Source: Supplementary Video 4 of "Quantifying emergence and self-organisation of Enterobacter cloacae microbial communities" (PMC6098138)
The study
The authors photograph populations of a motile bacterial strain, most closely related to Enterobacter cloacae by 16S rRNA sequencing, in soft agar, and develop mathematical measures of how the cells are arranged in space over time.

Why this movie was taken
It is one of four replicate experiments under the same conditions. About one million cells (10 µL) were placed at the centre of a 94 mm Petri dish holding a layer about 1.3 mm thick of 0.26% agar with M9 salts, glucose, succinate and four amino acids. The dish was sealed with parafilm and kept at 25 °C. There is no fluorescent marker: an LED panel lights the plate from above and a camera photographs it from below. Dense bacteria block light and look darker; regions with fewer bacteria look brighter. Single view of the whole dish. The printed clock runs from 0.00 to 91.17 h; the methods state one image every 10 min. No scale bar.

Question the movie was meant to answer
How does the distribution of bacteria across the plate change over time, if at all?

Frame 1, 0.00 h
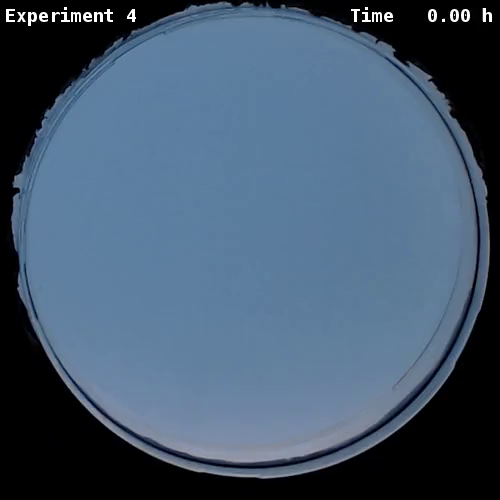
The system is a population of motile bacteria related to Enterobacter cloacae, about a million cells placed at the centre of a thin, soft gel. Relatives of this strain swim with rotating flagella, and 0.26% agar normally leaves water-filled pores wide enough for cells to swim through the gel. In Escherichia coli and similar species, chemoreceptors bias the runs and tumbles toward attractants such as certain amino acids. Growing cells eat the attractant locally, so the population makes its own gradient and can follow it outward as a travelling band. Glucose, succinate and four amino acids supply carbon, energy and possible attractants here, while oxygen may become limiting in the sealed dish. Some enteric bacteria also secrete attractants, such as aspartate, and gather into clusters; whether this strain does so is unknown from this frame. The experiment asks how growth, swimming and any signalling together arrange the cells over about four days.

At 0.00 h the population is still too sparse to block measurable light: the agar looks nearly even, with no dark spot even at the inoculated centre. The cells have yet to multiply or spread detectably, and the paler zone near one edge is uneven lighting, not a difference in cell density.

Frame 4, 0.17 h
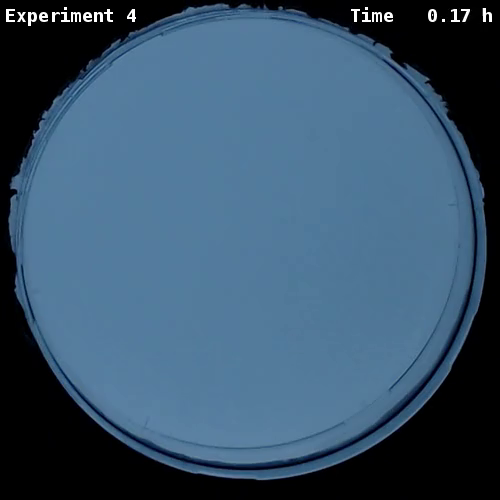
The bacterial population has not visibly changed in these ten minutes: no dark spot has appeared at the inoculated centre, and no band or cluster elsewhere. That is expected, because ten minutes is probably well short of one division for enteric cells at 25 °C in a minimal medium, especially if they are still in lag, adjusting their enzymes and transporters to the new carbon sources. Cells that are already swimming would probably spread by no more than about a millimetre through the gel pores, which would thin the inoculum rather than make it visible. The frame therefore cannot tell swimming cells from resting ones.

The whole plate changes tint and the pale zone near the edge fades, faster and over a wider area than a million cells at the centre could cause, so this is a change in lighting or exposure and supports the earlier reading of that zone.

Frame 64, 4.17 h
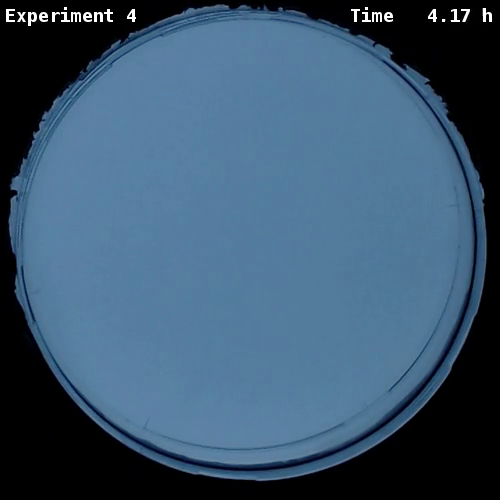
The population is still below what this plate can show four hours after inoculation: the agar over the inoculated centre stays as even as its surroundings, with no dark spot, ring or outgoing band. The cells may still be in lag or may already be dividing. Even three doublings, a generous guess for 25 °C in minimal medium, would give only about eight million cells. Spread by swimming through a disc one centimetre wide, they would reach just under 10⁸ per millilitre, and across a gel only 1.3 mm thick that would dim the light by roughly 2–3%, comparable to the uneven lighting here.

The blank plate therefore limits cell density but does not show that the cells are idle. Consumption of amino acids and oxygen at the centre, which could set up the gradients for a travelling band, may have begun unseen. The slight paling toward the rim is broad and not centred on the inoculum, so it is probably lighting rather than bacteria.

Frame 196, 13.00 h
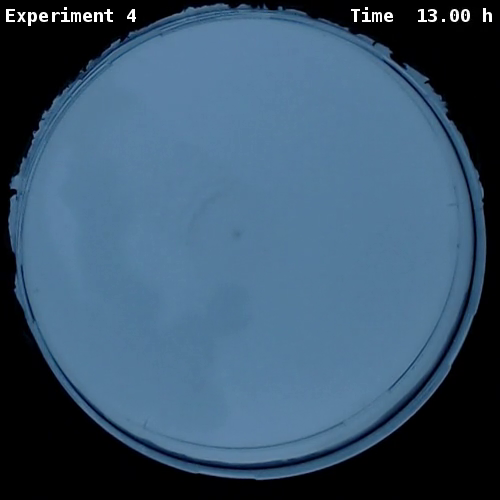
The population has multiplied enough to become visible, and it shows up where cells were probably left by liquid rather than where they swam. A small spot darkens at the inoculation site from about 8–9 h. Over the same hours an arc appears about 8.7 mm away, on one side only, followed by fainter concentric arcs near 11.5, 15 and 20 mm. By 11–13 h all of them lie within a faint, streaked strip running from the inoculum toward the rim. Each arc darkens in place and none advances, so this is not a swimming band. Local growth of cells deposited in ripples explains it better, probably after part of the drop ran over the soft gel. The spot is probably descendants of cells that stayed at the centre. Whether any of these cells swim cannot yet be seen.

The broad, lobed dark patches start near the rim by about 6 h, before the centre darkens, and spread without regard to the inoculum. They are more likely condensation in the sealed dish than bacteria.

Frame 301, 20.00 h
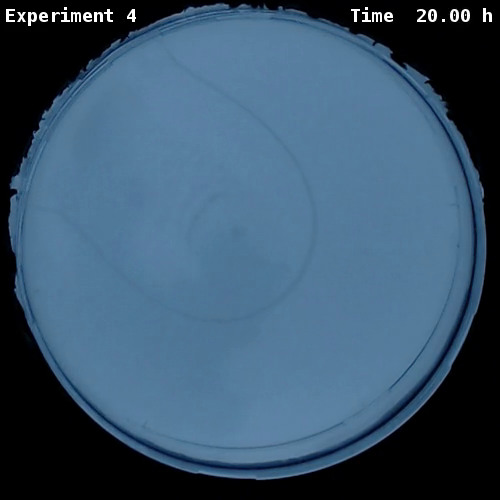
Swimming bacteria now form a coherent travelling band and partly empty the place where they began. A faint front forms along the edge of the seeded strip by about 15 h, and by 20 h a dark line about 1.3 mm wide curves round the inoculum and runs back to the rim along two flanks. Beyond the inoculum it advances steadily, at about 2.6–3.0 mm/h from 16.5 h, while staying narrow. Undirected spreading should broaden and slow down, and the agar behind is not uniformly dark as simple growth and dispersal would predict. Cells probably eat an attractant, perhaps an amino acid, and climb the gradient they create, as *E. coli* does.

The inoculum spot, darkest near 12–13 h, has lost more than half its contrast by 16 h and about two-thirds by 20 h. Much of this precedes the condensation patch that later reaches it, so many of its cells probably swam away, perhaps into the band.

The elongated outline follows the strip already lying between the inoculum and the rim: the front leaves both long sides and the enclosed area widens. Cells spread there, probably by liquid over the gel, therefore shaped the start of the invasion. The arc inside the strip stays where it was.

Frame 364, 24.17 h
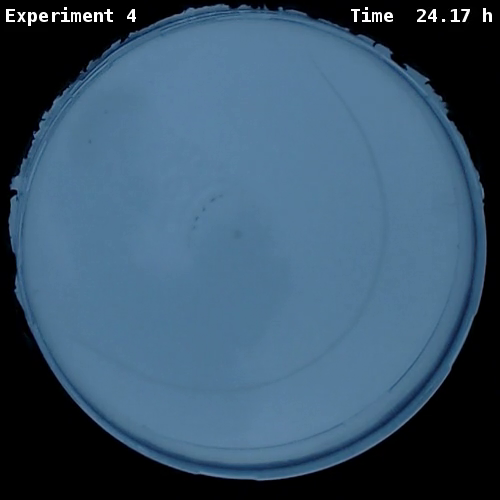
The bacteria now do two things at once: the band keeps invading fresh agar, and cells left far behind it gather into clusters. The front sweeps outward at a nearly steady 3.1–3.5 mm/h, slightly faster than before, and stays narrow, as expected if its cells keep renewing the gradient by eating attractant. Its flanks move along the rim and the outline rounds out, so the front is smoothing away its irregular start.

Near the inoculum, the stationary arc breaks into distinct dark spots from about 20–21 h. By 24.17 h about five lie roughly 2 mm apart, and at least two isolated spots have appeared toward the rim. Most of the arc's spots sit where it was already slightly denser hours earlier, so uneven seeding probably chose their places. Growth alone should darken the whole arc; sharp beading suggests that cells swim together, probably toward an attractant they release, as *E. coli* does with aspartate. Uneven local growth could contribute, and no signal is visible here.

The inoculum spot, which faded as the band left, darkens again over the same hours, so it too may be drawing in cells.

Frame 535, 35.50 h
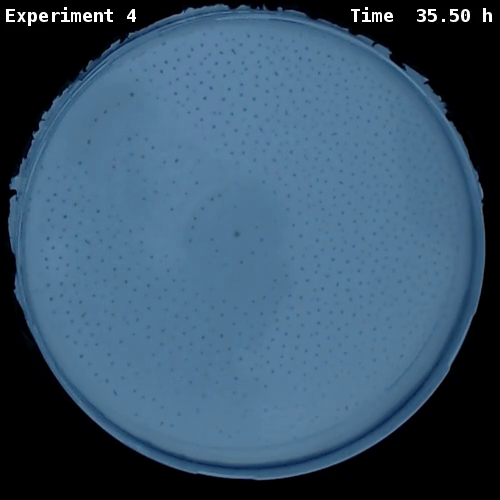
The bacteria have switched from invading the plate to clustering across it. The band moves at about 3.4 mm/h and is lost near the rim between about 25.5 and 28 h, first on its flanks, probably because it runs out of fresh agar. Cells left in its wake then gather into nearly 800 spots, beginning at about 26–28 h beside the seeded strip. On the far side of the inoculum, spotting sweeps outward, with most clusters appearing 7.5–10 h after the band passed. The trigger is therefore probably local: time to reach a threshold density, or to deplete a nutrient or oxygen.

Spots stay in place and darken, with nearest neighbours typically 1.8 mm apart. They are about one and a half times farther from their nearest neighbours than randomly scattered spots would be. Colonies growing from scattered single cells should lack this regularity; it fits cells swimming toward a self-made attractant, each cluster draining its neighbourhood. No signal is measured, however. The five arc spots persist undimmed. Spots are sparser within about 15 mm of the inoculum, so time since colonisation is not the only control.

The inoculum spot has more than tripled its contrast since 24 h and is now the darkest of all. Having paled and then darkened with the others, it behaves as a cluster that gathers cells, not only as a remnant.

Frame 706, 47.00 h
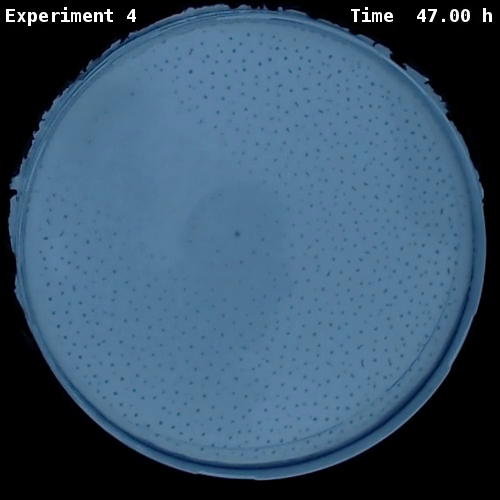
The population now runs clustering and dispersal at once, in different places. Cells in the last-colonised agar complete the pattern: far-rim clusters first appear mostly at 34–36 h, about 7–9 h after the band crossed there, and darken until about 43 h. This delay is close to that seen nearer the inoculum, so it supports a local trigger. The agar between far-side clusters pales slightly meanwhile, as expected if they recruit cells from it, though condensation or lighting could contribute.

The clusters in the early-colonised strip, between the inoculum and the rim, fade gradually and have nearly all gone by 47 h, after only about 16 h. The arc spots keep less than half their contrast. Clusters are therefore transient, and their loss roughly follows the order of colonisation. Probably local food or oxygen runs out, attractant release falls, and still-motile cells wander off; lysis is possible too. The inoculum spot is still as dark as at 36 h, so the densest cluster outlasts its neighbours.

Most clusters move only about 0.3 mm in eleven hours. A few become short rods or close pairs, consistent with neighbours drawing together and merging, as mutual attraction predicts. In another *E. cloacae* study about a third of clusters merged, and cells inside them stopped swimming while others joined or left (PMC8759663).

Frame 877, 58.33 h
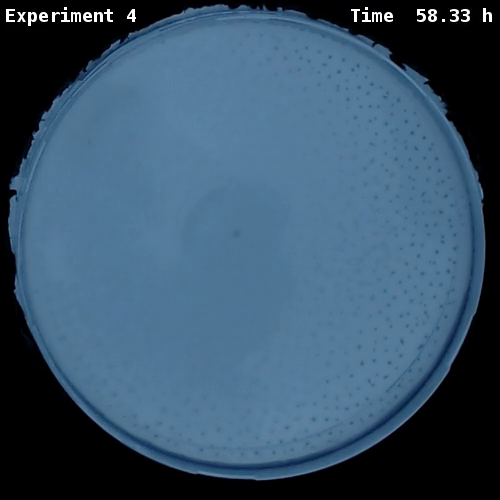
The bacterial clusters are now breaking up across most of the plate, in a sweep that follows the path of the invading band. Spots fade from the early-colonised side toward the far rim, the boundary moving at roughly 2–3.5 mm/h, almost as fast as the band did. Each place crossed by the band loses its clusters about 31–34 h after it passed. By 58.33 h distinct clusters remain mainly in a crescent along the far rim, where they formed last. The rim alone does not protect them, because those beside the early-colonised rim have nearly gone.

Most clusters fade in place, so they are losing density rather than migrating. As they fade, the agar between them darkens by about 2%, region by region at the same time. Cells leaving the clusters and spreading would do this; lysis of most cells would not. The ordered sweep favours a local clock, probably exhaustion of the substrate that supports attractant release, over plate-wide oxygen loss, which should affect all clusters together.

The inoculum spot loses about half its contrast between 46 and 56 h, as nearby clusters vanish, and then levels off. Part of it therefore dissolves like any cluster, while a remainder stays.

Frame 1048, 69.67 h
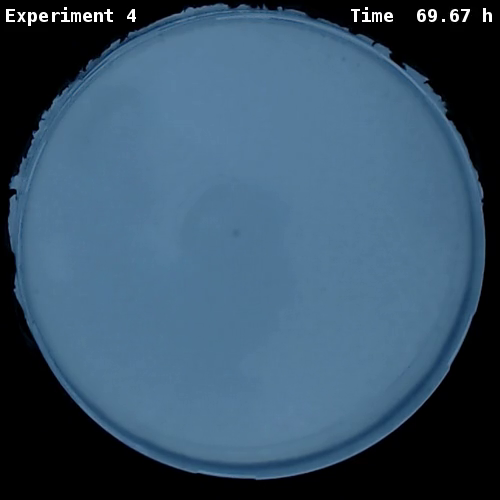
The bacteria complete the dissolution of their pattern. The crescent of clusters along the far rim fades from its inner edge outward, is faint by 62.17 h and is almost gone by 66 h. At 69.67 h the inoculum spot stands out, with only a few faint specks elsewhere. Far-side clusters were visible for about 26 h, much longer than the roughly 16 h in the early-colonised strip, so clusters have no fixed lifetime. Their loss is timed better by colonisation: on the far side it comes about 33 h after the band passed, with less spread than cluster age shows. This supports a local clock started when cells arrived, probably depletion of a substrate.

An average cluster loses most of its contrast in about four hours, widening slightly while the surrounding agar darkens. This favours cells swimming apart over lysis in place, although no single cell is seen. Vigorous swimmers freed from attraction would probably erase a millimetre-scale cluster within about an hour; slower fading suggests that attractant release declines gradually, that starving cells swim slowly, or that immobile cells must first regain motility, as in another *E. cloacae* strain (PMC8759663).

What remains of the inoculum spot outlasts nearly all clusters and is fading only slightly now. It may hold cells that do not swim or are bound together, unlike those that left earlier.

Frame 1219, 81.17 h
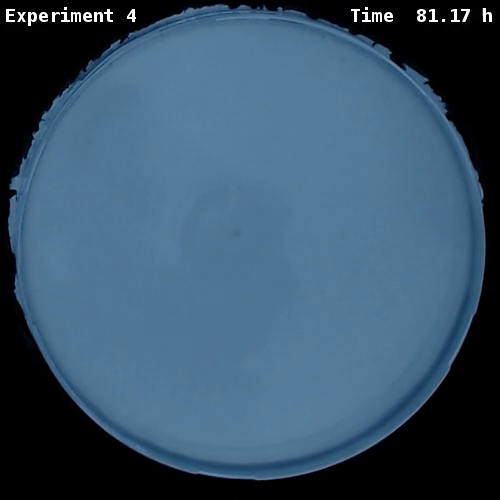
The population stays in its dispersed state: over 11.5 h no band, ring or new cluster forms, and the last faint specks near the rim barely show. This suggests that dissolving the pattern was not a brief pause before another round of aggregation, and that the cells probably lack the fuel to renew attractant release, though oxygen shortage is also possible. An even plate means only that density is nearly uniform. It cannot tell swimming cells from starved, stationary or dead ones.

The residue of the inoculum spot remains in place with almost unchanged contrast and width. Free swimmers would probably have blurred so small a spot within about an hour, so its persistence supports the idea that the cells left in it are non-motile or bound together; dead cells held in the gel would look the same. This applies only to the residue, because the spot earlier lost, regained and lost again much of its contrast, as exchange with swimming cells would produce.

The broad, lobed patch around it has kept its outline, still more likely condensation than bacteria.

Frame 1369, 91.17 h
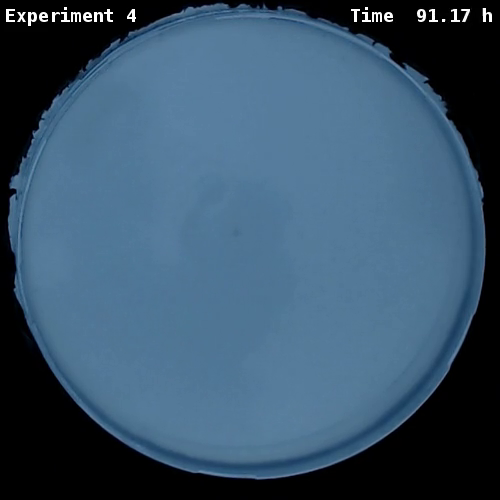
The population ends the experiment dispersed: over these last ten hours no band or cluster returns, and the last specks near the rim are lost into the background. The even plate resembles the one at the start but probably holds far more cells, now spread throughout the agar. Clustering thus happened once, between invasion and exhaustion, as expected if attractant release depends on a supply that is not renewed. Whether the cells are starved, short of oxygen or dead cannot be seen.

The inoculum spot stays in place but gradually fades, and is clearly fainter at 91.17 h than at 81.17 h. Such slow loss still argues against free swimmers, and fits bound or non-motile cells that slowly lyse or come loose; it also makes dead cells held permanently intact in the gel less likely.

The lobed patch shifts its edge beside the inoculum without any spot or front forming, which again suits condensation.

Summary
The bacteria grow, invade the gel, cluster once and then disperse. They are too sparse to see until about 8–9 h, when a spot darkens at the inoculum and a stationary arc appears 8.7 mm away, within a strip of growth that reaches toward the rim by 11–13 h. Liquid probably spread cells there. From about 15 h a narrow band of swimming cells leaves this strip, advances at roughly 3 mm/h, and is lost near the rim at 25.5–28 h. Its cells probably eat an attractant and follow the gradient they create, as *E. coli* does.

Cells left behind gather into spots, first along the arc (20–21 h), then across the plate, typically 7.5–10 h after the band passed, reaching nearly 900 at about 41 h. Their regular spacing (nearest neighbours about 1.8 mm apart) and occasional mergers suggest attraction to a self-made signal, which was not measured. Clusters then fade in the order of colonisation, from before 47 h to about 66 h, while the agar between them darkens, so their cells probably swim apart. Local fuel for the signal probably runs out. No cluster re-forms by 91.17 h.

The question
Yes, the distribution changes strongly: from undetectable (0.00 h), to a central spot and arcs in a strip (13.00 h), a travelling band (20.00 and 24.17 h), a plate-wide array of spots (35.50 h), a crescent of spots along the far rim (58.33 h), and near-uniformity with a faint inoculum spot (91.17 h). The movie answers this clearly for visible patterns, and partly for cell density: uneven lighting and probable condensation hide weak differences, and darkness is not calibrated to cell number. It does not show why the pattern forms or dissolves, nor whether the dispersed cells are alive. The three replicate movies repeat the sequence of band, clusters and dissolution, with most clusters appearing a few hours later.

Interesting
1. On the far side, clusters dissolve about 33 h after the band passed, whatever their age: they last about 26 h there but only about 16 h in the early-colonised strip. A local clock started by colonisation, probably fuel exhaustion, could set this. I am fairly sure of the timing, less of the cause. Add succinate, glucose or amino acids locally before fading, vary oxygen separately, and track live, swimming cells by microscopy.

2. The inoculum spot darkens, pales as the band leaves, darkens again with the clusters, and then fades to a residue that outlasts nearly all of them. It probably exchanges swimmers, while the residue may be non-motile or bound. The course is measured and recurs in the replicates, though the first paling is weak in one; the cause is a guess. Sample the spot at each stage, test motility and viability, and inoculate with a non-flagellated mutant.

3. Invasion starts from a strip reaching toward one rim, and later spots are sparser around the inoculum. Early liquid flow may have moved cells, so that initial placement shapes the whole sequence. All three replicates start elongated in the same direction in view, which suggests a tilt or a handling step. I am sure of the asymmetry, unsure of the flow. Image labelled cells from the first minutes, level the dish, and compare drop-on-surface with injected inocula.

